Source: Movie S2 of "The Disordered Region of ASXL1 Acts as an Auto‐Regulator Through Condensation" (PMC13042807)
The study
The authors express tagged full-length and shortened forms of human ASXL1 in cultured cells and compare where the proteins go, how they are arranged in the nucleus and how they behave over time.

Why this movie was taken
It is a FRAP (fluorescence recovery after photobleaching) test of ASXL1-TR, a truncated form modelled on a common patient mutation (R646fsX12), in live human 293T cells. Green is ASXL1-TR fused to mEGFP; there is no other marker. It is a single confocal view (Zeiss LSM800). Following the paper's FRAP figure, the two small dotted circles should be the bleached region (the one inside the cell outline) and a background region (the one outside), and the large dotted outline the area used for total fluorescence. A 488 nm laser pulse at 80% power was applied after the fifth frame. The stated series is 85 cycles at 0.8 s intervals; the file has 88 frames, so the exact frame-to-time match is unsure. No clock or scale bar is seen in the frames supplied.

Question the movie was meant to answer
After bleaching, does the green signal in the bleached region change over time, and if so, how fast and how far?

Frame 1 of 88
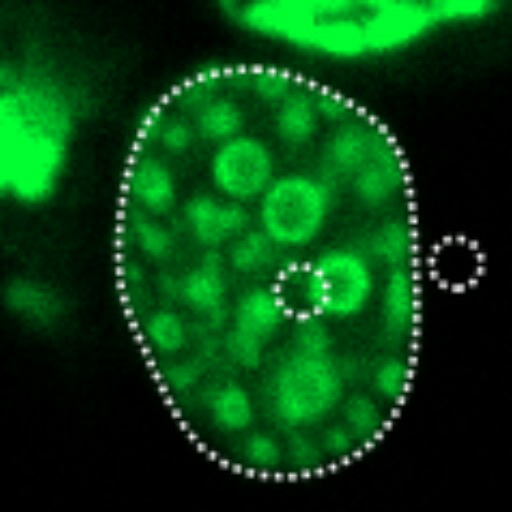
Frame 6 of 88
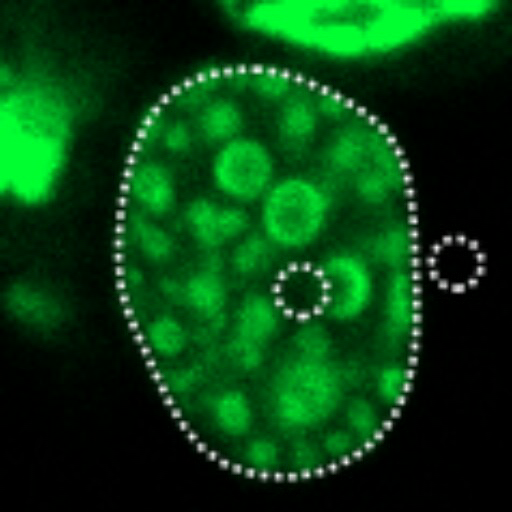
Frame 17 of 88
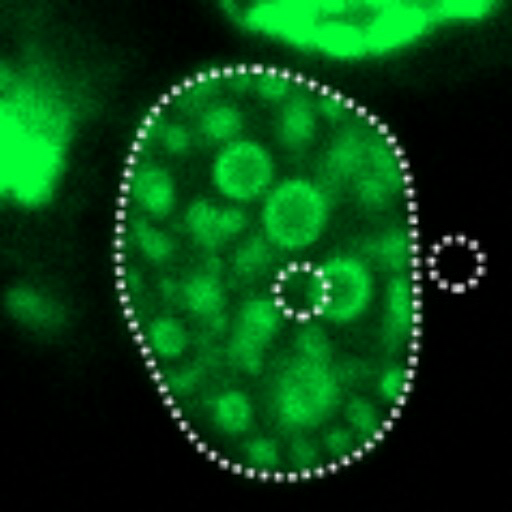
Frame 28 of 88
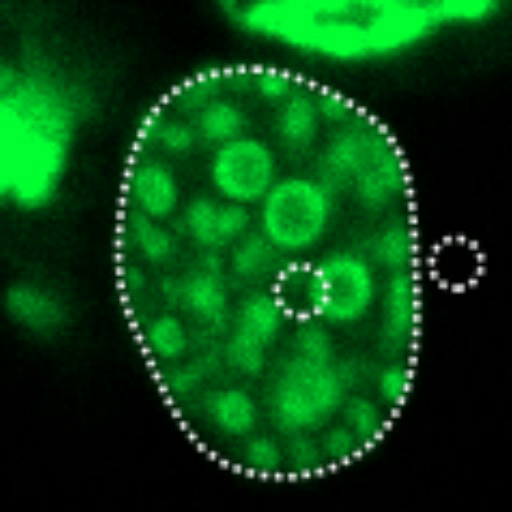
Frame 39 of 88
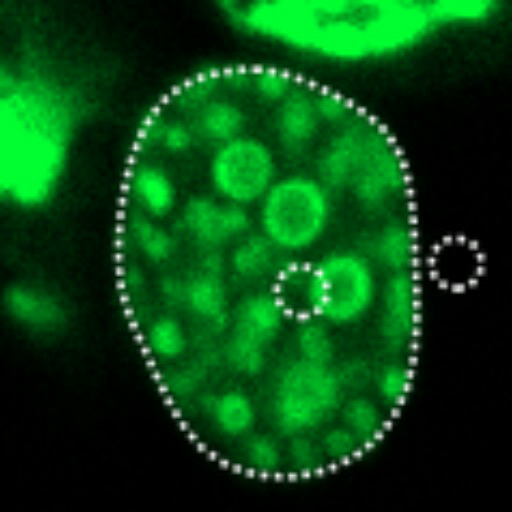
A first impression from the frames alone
Large ASXL1-TR bodies are shells with a weaker but not empty core. Seen: three large bodies carry more protein in a rim than in the core throughout, and the bleached rim re-forms in its old place as a closed ring. A few small bodies look faintly ring-like in some frames (for example 5, 18 and 60), near the resolution limit. Inference: the core may hold RNA, chromatin, a nucleolus-like structure or a partner that partly excludes ASXL1-TR, or the protein may form a hollow or layered condensate above a certain size. The background does not explain a rim. Since molecules turn over while the ring persists, the preference for the rim is actively kept or is an equilibrium property, not a fixed scaffold of this protein alone.

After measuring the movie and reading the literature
Truncated ASXL1 droplets are liquid shells, already reported
In two cells filmed, the large droplets made by truncated ASXL1 have a bright outer layer and a dimmer middle, and one bleached droplet refilled in the same pattern, but the paper's own authors already describe these rims.

The tests that would settle this, a z-stack, a core marker and another tag, cannot be run on these movies. What follows rests on seven bodies in two cells and one bleached body.

The first reader saw that the largest bodies of truncated ASXL1 are brighter at the edge than in the middle. That is correct for 3 of 3 large bodies: the core is dimmer than the mean rim in all 88 frames, with mean ratios of 0.83, 0.70 and 0.70, and saturation and lateral drift do not explain it. Body A is the weakest case; before the bleach, two of its eight rim sectors are no brighter than its core. The extension to small bodies fails in 8 of 10, and the other two dip by at most 9%.

A solid ball does not explain the rim. Simulated with confocal-like blur it never shows one, whereas a shell with a core near half the rim level does. How empty the core is depends on the unknown axial blur, so 'not empty' is likely, not proven. In Movie S1, 4 of 4 chosen bodies start with ratios of 0.68 to 0.75, but all four lose contrast within minutes. In the largest, the rim dims while the centre stays level, as simulated for a shell sliding out of focus; real loss of layering is not excluded.

In the one bleached body, rim and core both refill and the ring returns in place. Corrected against two unbleached bodies, the rim levels off at 0.91 and the core at about 0.97-1.0, with half-times of about 8 and 25 frames. So molecules exchange while the layering returns. This fits an equilibrium preference and does not show that energy is spent on it. A size threshold is unlikely, because in Figure 6D small bodies are rings and the largest is filled. RNA, chromatin, a nucleolus or a partner as the core all remain untested.

The authors already know this. Their Discussion says the condensates 'often display rim-enriched (ring-like) intensity profiles' and offers optical sectioning and interfacial partitioning; Figure 1F shows this nucleus. Supplementary images could not be opened. Mobile shells around a different core are also known for RNA-binding-deficient TDP-43, and basic poly-PR forms hollow, less mobile nuclear bodies. What remains new is a set of numbers and a simulation against the solid-droplet reading. The finding is real, reported, and of modest interest.

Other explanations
1. Solid droplets whose rim comes from optical sectioning (raised in the paper): uniform-ball model gives no rim; about 3%. Lensing by the droplet was not modelled; filled bodies in the same nucleus argue weakly against it; about 5%.
2. ASXL1-TR coating nucleoli or another existing body: the paper places puncta at the nucleolar periphery. Against: Movie S1 rings are numerous and vary in size, and one at upper right is ringed in frames 3-6 and filled in 7-8, though focus change could also do that. No marker, so open; about 30% for at least one of the three.
3. Empty core filled by out-of-focus light: under strong axial blur (sigma 0.8 um) a core at or below nucleoplasm level gives 0.50-0.72, overlapping B and C. So 'not empty' is likely, not proven; about 25%.
4. Saturation or display scaling: about 1%; an unknown display gamma could change the ratios but not their order.
5. Tag or overexpression effect on the layering: not testable here; the paper reports that tags alter the bodies.

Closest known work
PMC13042807 (source, opened): states the rim enrichment and shows it. Left over: core/rim numbers for 3 + 4 bodies, separate rim and core recovery in one body, and the simulation that solid balls give no rim.
PMC12688062 (opened; nearest outside paper): RNA-binding-deficient TDP-43 shells in yeast nuclei, z-stack proof of a sphere, rapid FRAP recovery in the shell (n = 10), fusion keeping the core, Hsp70 in the core. Same: mobile protein shell around a different core. Differs: protein, organism, core identified.
PMC11465050 (opened): basic poly-PR forms hollow-centre nuclear condensates limited by RNA. Differs: about 250-500 nm and low mobility.
PMC7870978 (opened, a check, but only a reference list passage was returned; abstract seen): in vitro multiphase protein-RNA droplets.
PMC13001306 (not opened, abstract): simulated rules for layered and vesicle-like condensates.

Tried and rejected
Saturation, lateral drift and repeated frames excluded. Solid-ball optics rejected by simulation. Small-body rings mostly rejected, 8 of 10 negative, with the three large bodies as positive control. Size threshold not supported by Fig 6D, by eye. Full recovery of the bleached rim withdrawn after correction: plateau 0.91. My earlier statement that every pre-bleach rim sector beats the core was wrong for body A (2 of 8 do not). Slow strengthening of the rings may be focus change, not resolved. Seven searches returned no other report of ASXL1 shells in titles or abstracts.

